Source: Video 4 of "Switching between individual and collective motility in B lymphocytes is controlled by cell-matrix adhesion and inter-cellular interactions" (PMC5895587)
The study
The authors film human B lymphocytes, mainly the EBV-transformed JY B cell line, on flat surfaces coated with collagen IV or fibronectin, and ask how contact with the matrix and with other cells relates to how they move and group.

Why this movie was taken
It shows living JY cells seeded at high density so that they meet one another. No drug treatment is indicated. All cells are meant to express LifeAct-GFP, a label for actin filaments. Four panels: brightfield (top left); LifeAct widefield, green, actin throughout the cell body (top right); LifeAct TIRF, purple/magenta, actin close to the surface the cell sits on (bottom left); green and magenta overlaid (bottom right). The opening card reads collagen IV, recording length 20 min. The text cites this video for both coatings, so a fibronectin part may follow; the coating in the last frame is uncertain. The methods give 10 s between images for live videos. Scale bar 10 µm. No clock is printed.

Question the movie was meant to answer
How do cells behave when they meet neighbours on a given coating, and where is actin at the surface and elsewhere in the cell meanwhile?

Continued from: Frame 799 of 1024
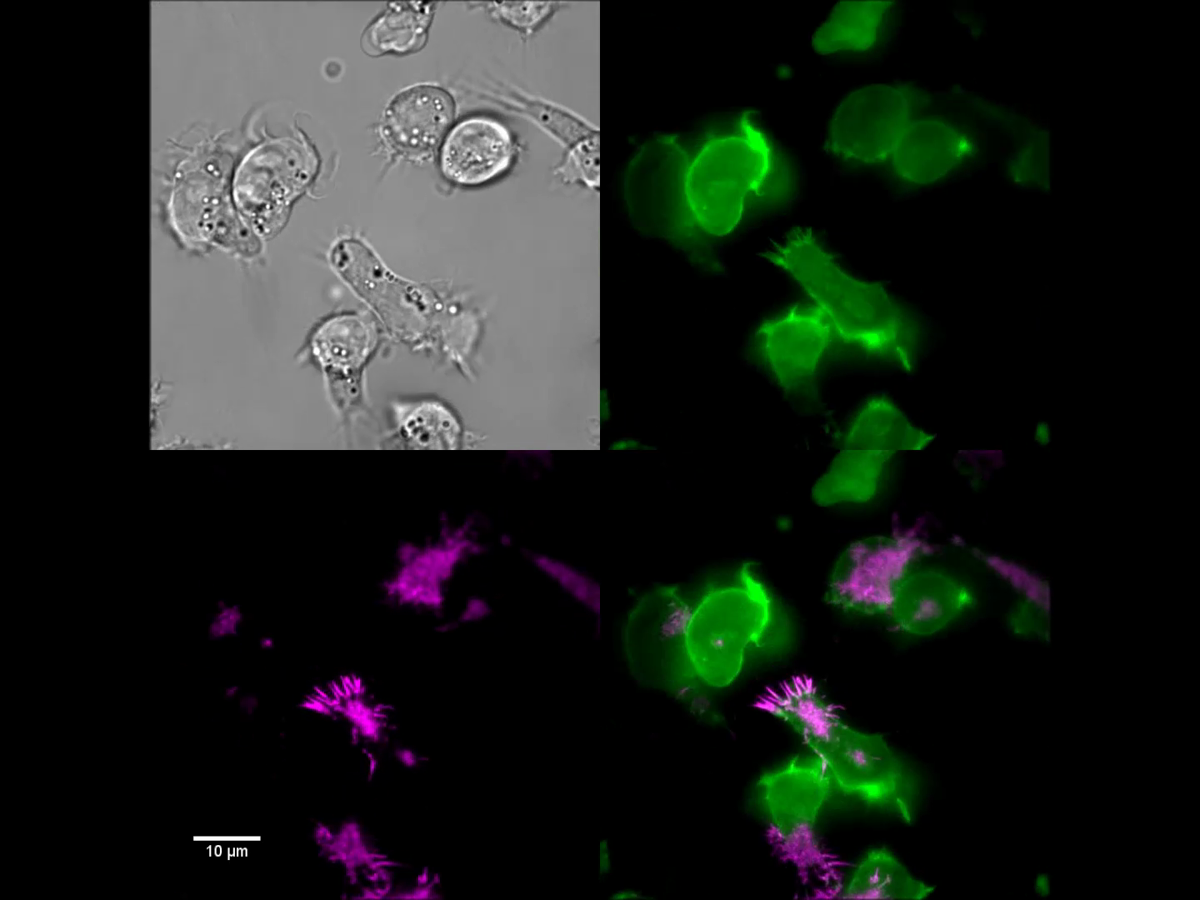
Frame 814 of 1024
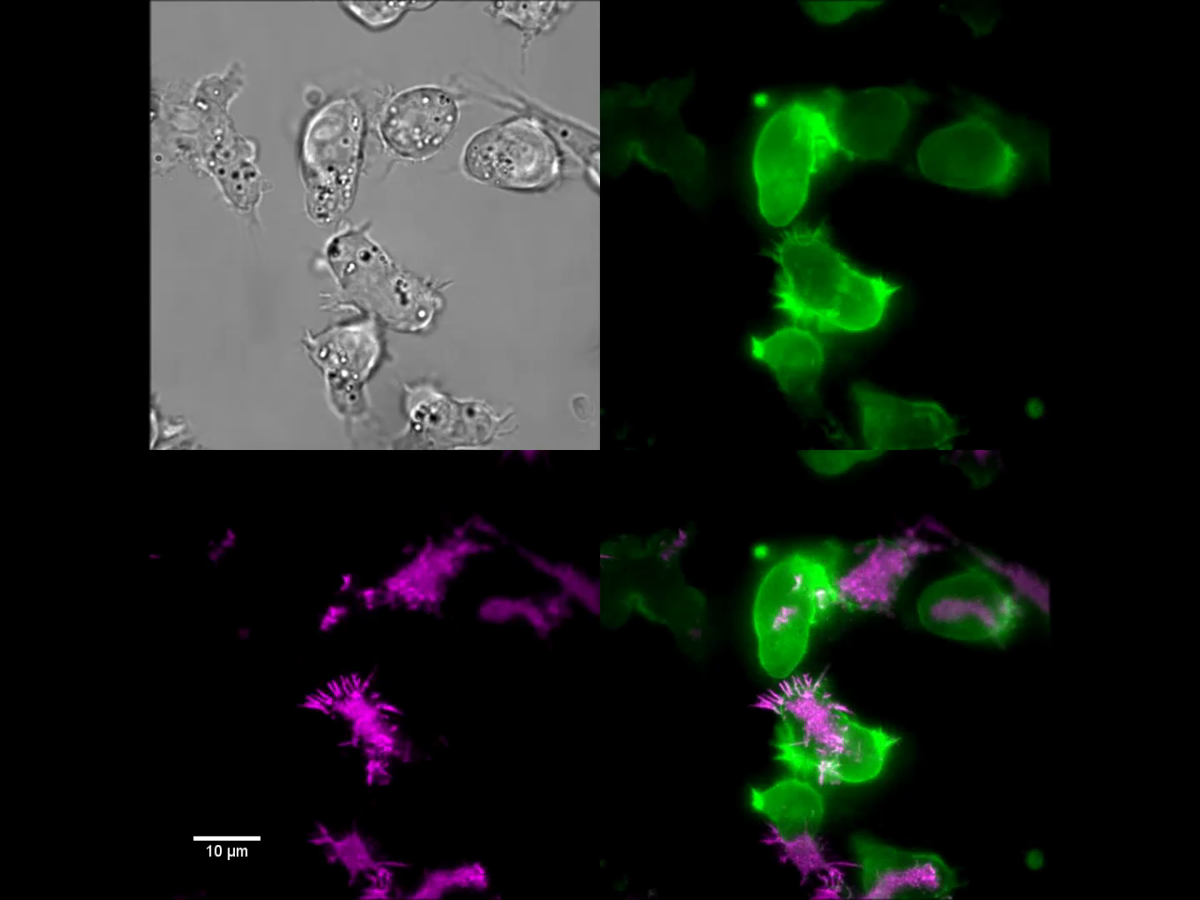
On fibronectin, the JY cells swap partners again. The strongly labelled left cell throws out broad ruffles toward the upper group, while the weakly labelled cell stretches the other way. Their touching rears hold briefly, then part, so any tether was releasable and did not keep the partner in tow. The left cell's front reaches the upper group's round cell. TIRF patches appear at that front only after the ruffles have spread, then one forms beneath the body: protrusion again precedes touchdown.

The oval cell follows its departed neighbour, leaving the round cell. Its TIRF spot enlarges, gains a second spot near the actin-rich front and fuses with it into a curved streak, so matrix contact probably builds forward as it advances.

The central cell shortens instead. Its far end rounds up, while spiky actin and a footprint extension grow on the flank facing the cell below, whose own actin retreats to a corner pointing elsewhere. The rear fan still holds, probably limiting travel while the cell redirects its front.

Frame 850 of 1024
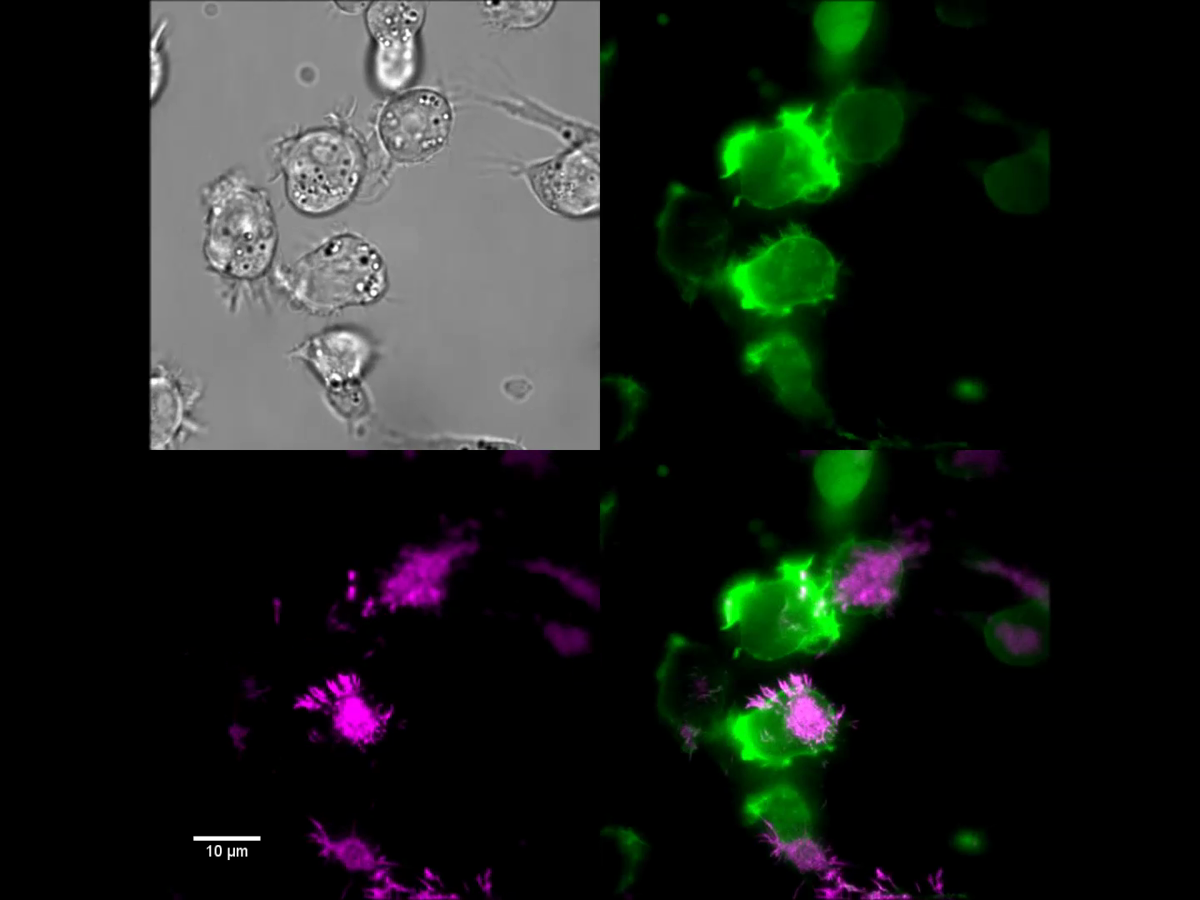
On fibronectin, the strongly labelled left JY cell collapses its front after reaching the round cell, then rebuilds. Its ruffles shrink to a raised tip, its TIRF actin falls to dots, and its cortex stays smooth for a while; spiky ruffles then spread on two opposed sides. The side facing the round cell regains TIRF spots last, again protrusion before touchdown. Two fronts probably hold it in place.

The central cell turns instead. Its former far end withdraws while actin moves to the flank facing the cell below. The footprint sends out arms, bends into a hook, then compacts beside the persistent fan. It ends with vesicles opposite an actin-rich front that meets the returning weakly labelled cell. Anchorage again outlasts polarity.

The cell below loses its contact with the central cell but keeps its narrow footprint, so this matrix grip outlasts the pairing. Meanwhile a blurred, upright cell settles against the round cell with no TIRF actin of its own, probably supported by its neighbour. The oval cell moves off as its footprint shrinks.

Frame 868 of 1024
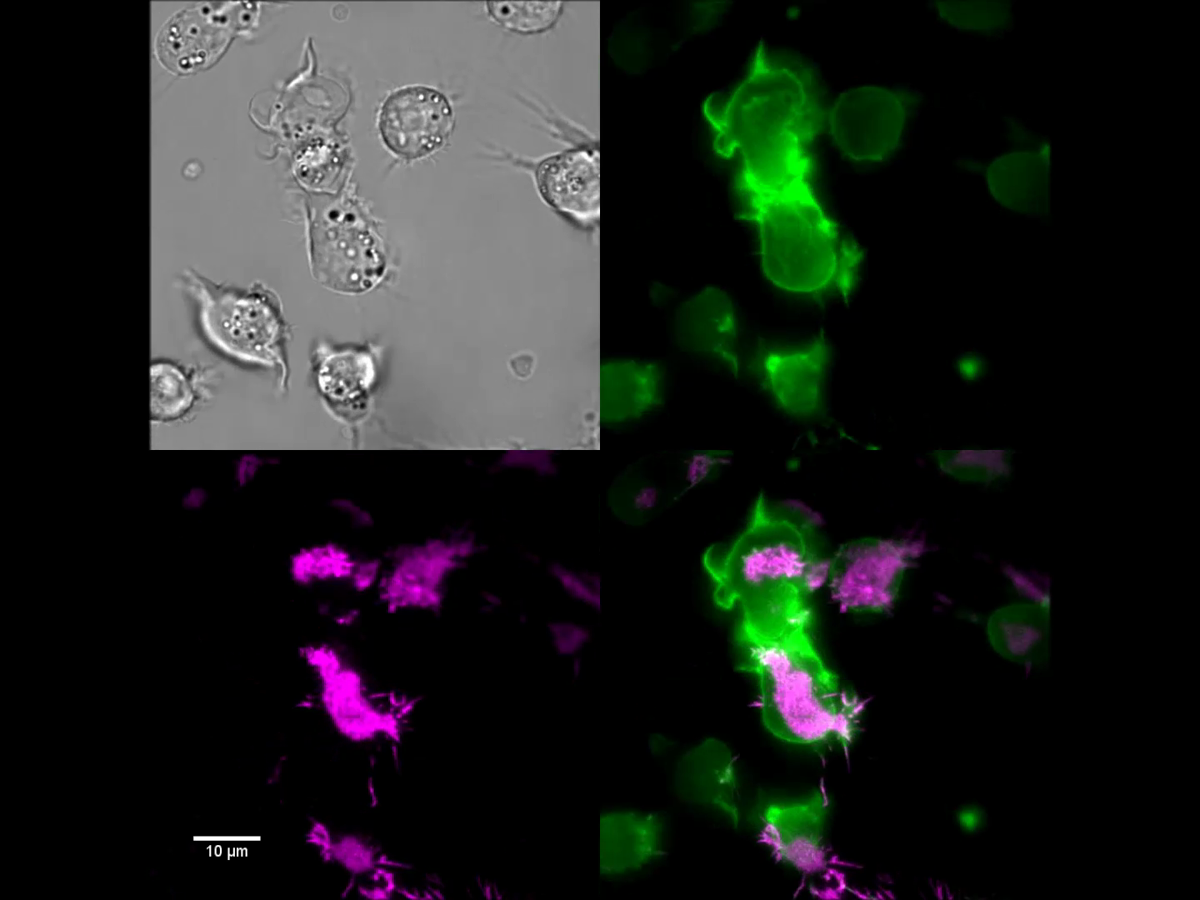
The strongly labelled left JY cell resolves its opposing fronts by keeping the one that faces free space. TIRF patches form under its body and both fronts, and a lobe toward the central cell touches down briefly before shrinking. The free front then spreads and its TIRF patch grows into a broad footprint as the patch under the body fades. Matrix contact therefore builds forward with the advance, probably giving the winning front traction. The cell detaches from the round cell, whose footprint barely changes, but its rear stays joined to the central cell through an actin-rich neck.

The central cell turns its old rear into a front. Its footprint expands into the fibre fan, actin builds facing the left cell, and the old front fades as the weakly labelled cell leaves. Body and footprint then stretch toward the new contact, so the fan was not a permanent rear anchor. The contact may direct this turn, though spontaneous repolarisation is possible. The upright cell leaves, so its support was temporary.

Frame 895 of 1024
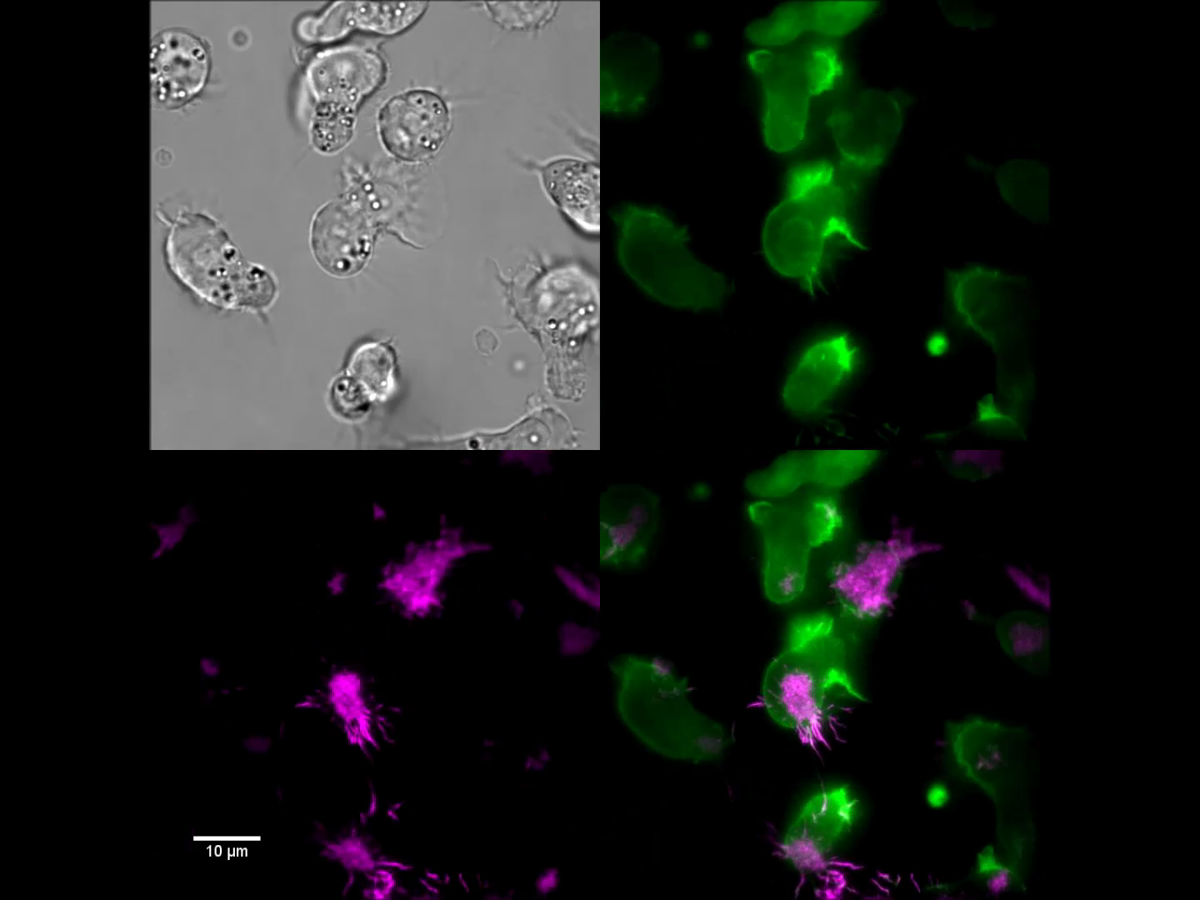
The left and central JY cells dissolve their fibronectin-side pairing after the left cell has already lost most of its matrix contact. The left cell's broad TIRF footprint shrinks first, about 40–60 s before the neck parts, while its front briefly presses against the round cell again and the neck to the central cell stays actin-rich and gains its own TIRF patch. The neck then parts, and the left cell draws its vesicle-filled rear clear behind actin-rich front corners, leaving the round cell too and retaining only small TIRF spots. Its broad footprint was therefore temporary, which weakens my suggestion that it gave the winning front lasting traction.

The central cell withdraws its footprint from the contact but keeps a spiky front on that side, so continued contact is not needed to maintain this polarity. Its compact footprint and rear fibres persist, probably resisting advance.

The cell below rounds, then stretches away from its nearly fixed footprint, building an actin cap at the opposite, raised-looking end. The round cell's broad footprint endures, while a newcomer, blurred and probably raised, reaches the left cell's front.

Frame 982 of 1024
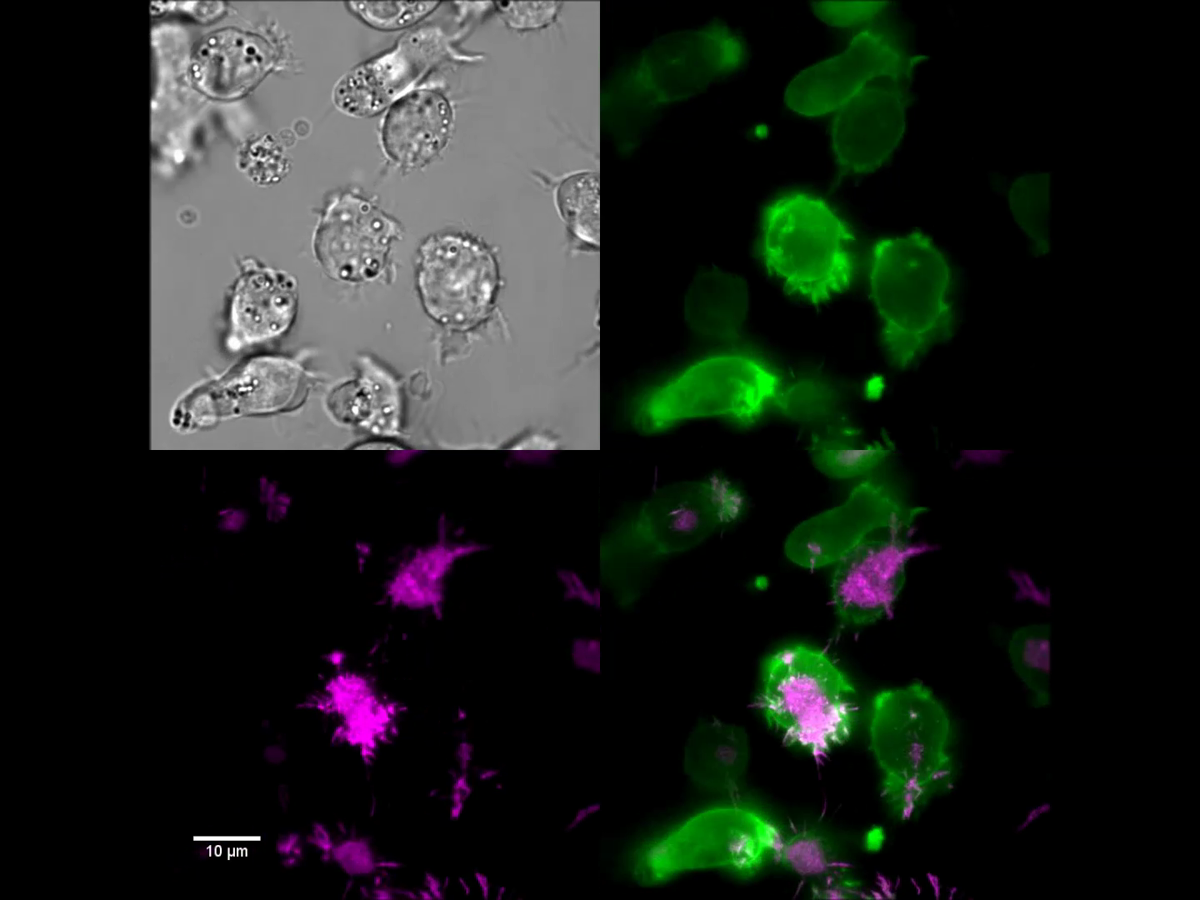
The central JY cell abandons its directed front for an all-round one, yet stays put. Its ruffles merge into a cap, which gives way to a broad spiky rim as its TIRF footprint spreads sideways, doubling from about 50 µm². This starts while both approaching neighbours are still short of its body, so body contact did not trigger it, although filopodia could already touch.

The two arrivals then meet it and turn. The weakly labelled cell rounds up at the contact, puts out a new front on its far side and pulls free of a thin tether. The labelled right neighbour stays longer: the central footprint compacts, briefly sends an arm to the actin-rich interface between them, shrinks, and thickens again as they part. This recovery shows that sustained contact is not needed for matrix-near actin. The neighbour rounds up, with a ragged edge away from the contact over a streak of small TIRF patches.

The left cell loses its front corners, then rebuilds actin toward the round cell. Its TIRF patches bloom there and shrink to one spot before it elongates past, a brief grip. The round cell's footprint persists throughout.

The cell below loses its raised cap but keeps its footprint, and a strongly labelled newcomer reaches it with TIRF spots beneath its front.

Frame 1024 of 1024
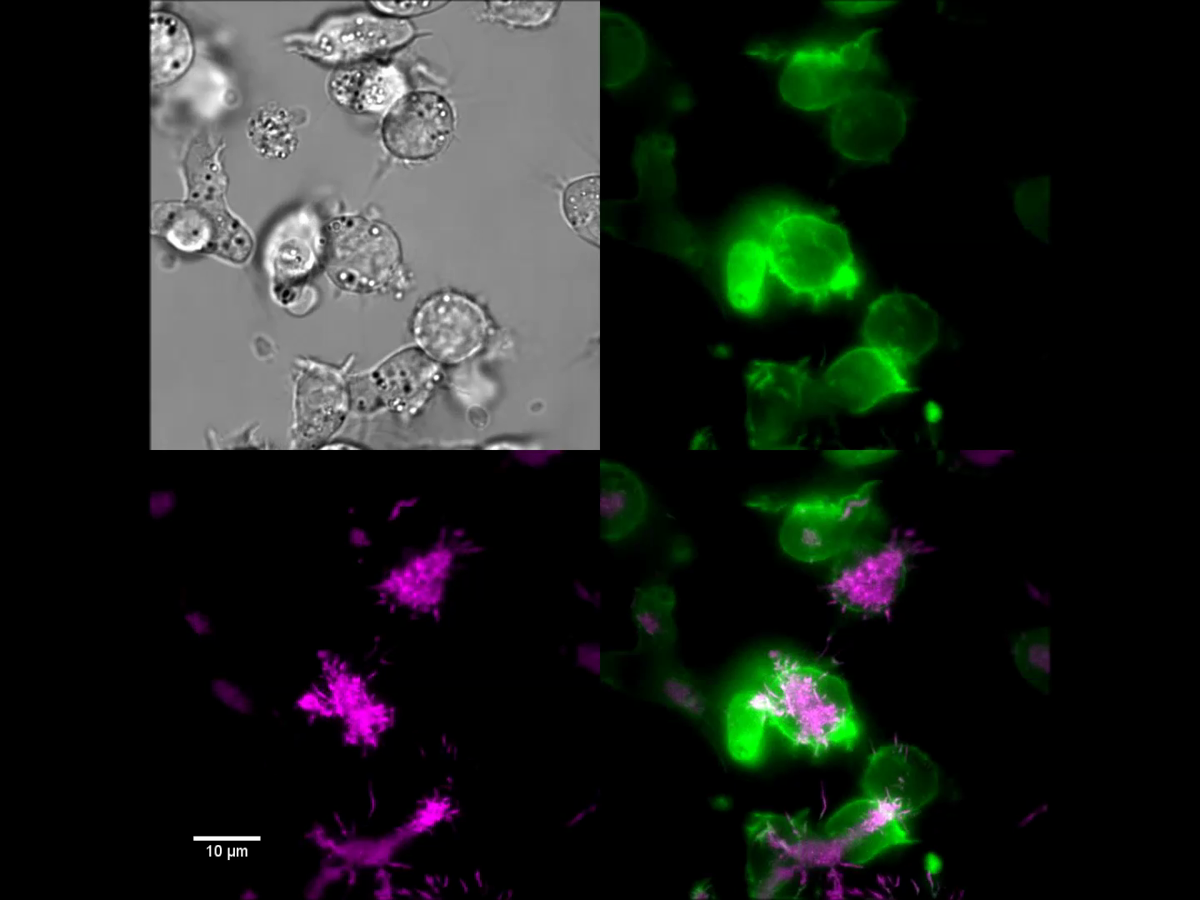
The fibronectin sequence ends with the JY cells still joining and re-polarising around a few durable matrix contacts. The strongly labelled newcomer drives an actin-rich front into the central cell. Both cells then lose their ruffles where they meet, and the newcomer becomes smooth and blurred alongside, probably raised off the matrix. The central cell gathers its remaining actin into a corner pointing away from the newcomer and toward the right neighbour, which it touches. The newcomer may suppress its front on one side, but the second contact could equally be drawing it. Its footprint thins, then recovers with an arm toward the newcomer, though either cell could own that arm.

The right neighbour rounds as its TIRF streaks thin. A cell below reaches it with an actin-rich front; a TIRF patch appears there afterwards and joins the older footprint as a long band, possibly spanning two overlapping cells. Protrusion again precedes touchdown.

The weakly labelled cell forks its front, and one prong reaches the central cell. The newcomer then wedges between them, and the weakly labelled cell withdraws that prong and turns its front away. The round cell's footprint persists beside changing partners, so strong grip and brief pairing coexist. With one field per coating, the movie cannot attribute these differences to the matrix.

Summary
JY B cells divide actin between the matrix, free-facing fronts and neighbouring cells, and redistribute it repeatedly. Each coating has 121 different images, which at 10 s apart gives the 20 min on its card, so one file frame is about 4 s. On collagen IV, cells are already clustered at frame 211. By 367 (about 10 min) several form a rosette around a small central cell, with tapered rears converging and fronts facing outward. Cells leave and return (381–443), one docks tail-first (463–489), and the group persists to 514. One cell repeatedly rounds, spreads and repolarises over a TIRF footprint (286–514) whose centre stays within about 4 µm although its area varies from about 50 to 190 µm². Others move with little matrix-near actin.

On fibronectin, cells begin in pairs and a short chain (724), then swap partners (748–1024). The left cell reverses by turning its rear into its front (769). The central cell keeps a fan of rear fibres (748–850), then turns toward it (868). The round cell's footprint stays in place with steady brightness past several partners. Fronts often spread before TIRF actin appears beneath them, so ruffling probably explores first and matrix contact follows, though 769 shows an exception.

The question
The movie answers partly. Cells meeting neighbours touch, sometimes tether, reorient or round up, then separate or stay; contact has no single outcome. The collagen IV field keeps a rear-joined cluster (367–514), whereas the fibronectin field shows briefer pairings (748–1024). The study's 12-hour, low-magnification movie looks similar: JY cells build large clusters on collagen IV but stay mostly single or in small groups on fibronectin, though starting densities may differ. At the surface, TIRF actin ranges from dense central footprints to transient spots or almost none. Elsewhere, widefield actin concentrates in ruffles, spikes, cell contacts and thin cortex, often outside the footprint (418, 724, 814, 1024). The location of actin is shown fairly clearly. Whether contact or coating causes the changes is not: there is one field per coating here, labelling varies, cells overlap, and TIRF actin is not a direct measure of adhesion. One large footprint spread began before neighbours' bodies arrived (915–921), so not every change near a contact is caused by it.

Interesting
1. Matrix footprints outlast polarity (286–514, 724–1024). A stable actin-rich contact might let a cell sample directions without travelling. I am confident in the persistence of position, less so in the function. Image integrin and paxillin with TIRF, use interference reflection to measure membrane closeness, and block β1 integrins.

2. The rosette joins by its rears (367–514), and one cell docks tail-first. Uropods may carry a releasable cell–cell adhesive that leaves fronts free to explore. The arrangement is fairly clear; the molecule is a guess, though T-cell uropods carry ICAM-1 (PMC2276041) and LFA-1–ICAM-1 maintains clumping of EBV-transformed B cells (PMC5705804). Label both, then block either and measure rosette lifetime and rear attachment.

3. A fibre-rich rear becomes a front (748–868). The fan may be retraction fibres held by adhesions, and could offer a ready-made foothold when a neighbour lies on that side. The turn is well supported; the foothold idea is speculative, because spontaneous reversal is possible. Compare reversal toward fibres with and without neighbours, cut fibres by laser, and quantify reversals in the study's Y27 and CK869 recordings, which target ROCK and Arp2/3.

